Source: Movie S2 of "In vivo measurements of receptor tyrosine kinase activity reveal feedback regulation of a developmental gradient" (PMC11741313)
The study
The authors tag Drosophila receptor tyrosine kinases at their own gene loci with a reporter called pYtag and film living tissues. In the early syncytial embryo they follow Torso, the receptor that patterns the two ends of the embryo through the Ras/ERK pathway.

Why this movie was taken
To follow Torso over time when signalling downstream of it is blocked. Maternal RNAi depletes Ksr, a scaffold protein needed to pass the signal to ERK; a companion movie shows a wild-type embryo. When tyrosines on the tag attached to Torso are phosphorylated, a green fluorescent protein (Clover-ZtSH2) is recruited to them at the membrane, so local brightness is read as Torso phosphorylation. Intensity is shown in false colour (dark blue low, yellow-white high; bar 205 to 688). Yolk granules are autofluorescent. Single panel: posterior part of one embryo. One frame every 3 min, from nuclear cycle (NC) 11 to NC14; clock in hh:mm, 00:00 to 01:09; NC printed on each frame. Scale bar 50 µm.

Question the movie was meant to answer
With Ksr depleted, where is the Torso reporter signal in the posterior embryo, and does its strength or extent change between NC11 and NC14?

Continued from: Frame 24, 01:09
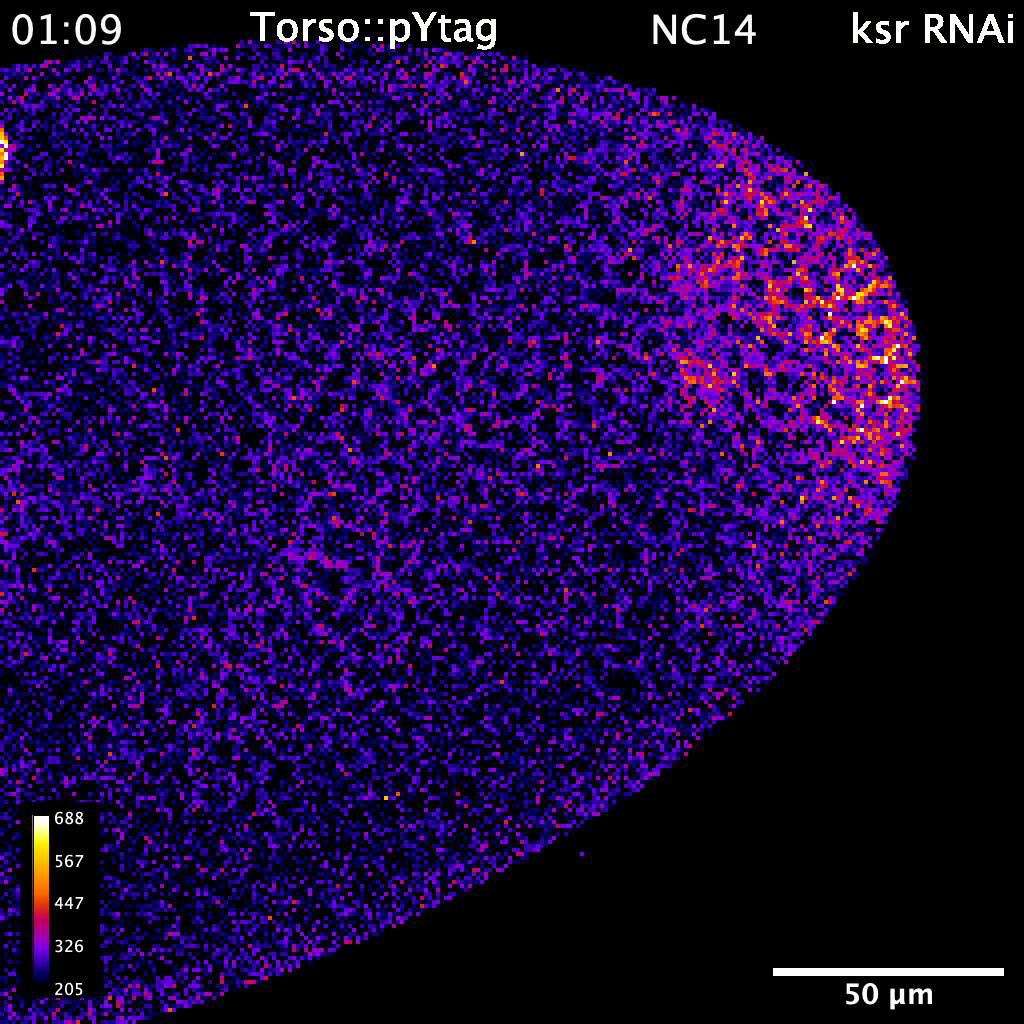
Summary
Torso is a receptor tyrosine kinase distributed around the syncytial embryo and, from other work, activated by Trunk near the poles. It phosphorylates itself before Ras, Raf, MEK and ERK act, whereas Ksr supports the later Raf-to-MEK step. At 00:00 (NC11), Clover-ZtSH2 already forms a grainy posterior cap, consistent with Torso phosphorylation despite Ksr depletion. Entering NC12 (00:15), it resolves into arcs and partial rings, then returns to grain by 00:24. A mesh forms again in NC13 (00:27 to 00:45), breaks by 00:48 and becomes a dense cap at 00:51. As NC14 begins, lines reform (00:54 to 00:57) and persist to 01:09. Mesh spacing falls from about 20 µm in NC12 to 10–13 µm in NC13 and 6–8 µm in NC14, as expected if furrows outline nuclear territories that shrink with each division. Yolk granules reveal cytoplasm streaming to and fro. Most leave the section by 00:33, when a faint lattice appears beyond the bright zone; a finer honeycomb follows from 01:00, so the plane probably lies in the cortex from mid-NC13 on.

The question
With Ksr depleted, the Torso reporter stays at the posterior cortex from NC11 to NC14 (00:00, 00:15, 00:27, 00:51, 01:09). Its strength fluctuates, dipping at 00:48 and peaking at 00:51 to 00:54, but average polar signal above the lateral background is about the same at 01:09 as at 00:00. The zone does not expand. On one flank, bright signal retreats from roughly 60–70 µm to 30–40 µm from the pole, mostly between 00:24 and 00:27, which may be section or true narrowing. In the companion wild-type embryo, the same reporter is bright in NC11 and NC12 but fades through NC13 to about a third of its starting level and stays low in NC14. Persistence here therefore fits loss of negative feedback from the ERK pathway onto Torso. That rests on one embryo of each kind, with different planes and an NC13 that lasts about 27 min here against 15 min in wild type, and neither ERK nor knockdown is shown. Membrane folding, unbound reporter and a changing plane also limit how exactly brightness reports phosphorylation.

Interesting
1. Clover-ZtSH2 sharpens into lines at the starts of NC12, NC13 and NC14 and turns grainy at the ends of NC12 and NC13. Probably the furrows are being rebuilt and resorbed (fairly confident), although Torso phosphorylation might itself vary with the cycle. Membrane and nuclear markers, plus tagged total Torso, would allow the reporter to be normalised to membrane and receptor.

2. The active zone becomes lopsided, shrinking on one flank while the other holds (00:00, 00:27, 01:09). This could reflect uneven ligand activity, or embryo tilt and cortical drift (low confidence in a biological asymmetry). Whole-pole volume imaging of several oriented embryos would decide.

3. A sharp curved line appears roughly 55–80 µm from the pole at 00:15 and blurs by 00:24, and a similar deep structure recurs in NC13, fading with the polar mesh by 00:42. Its timing favours furrow membrane seen face-on (moderate confidence); reporter-rich cytoplasm between yolk remains possible. Volume imaging with a membrane marker, plus a tag whose tyrosines cannot be phosphorylated, would separate these.

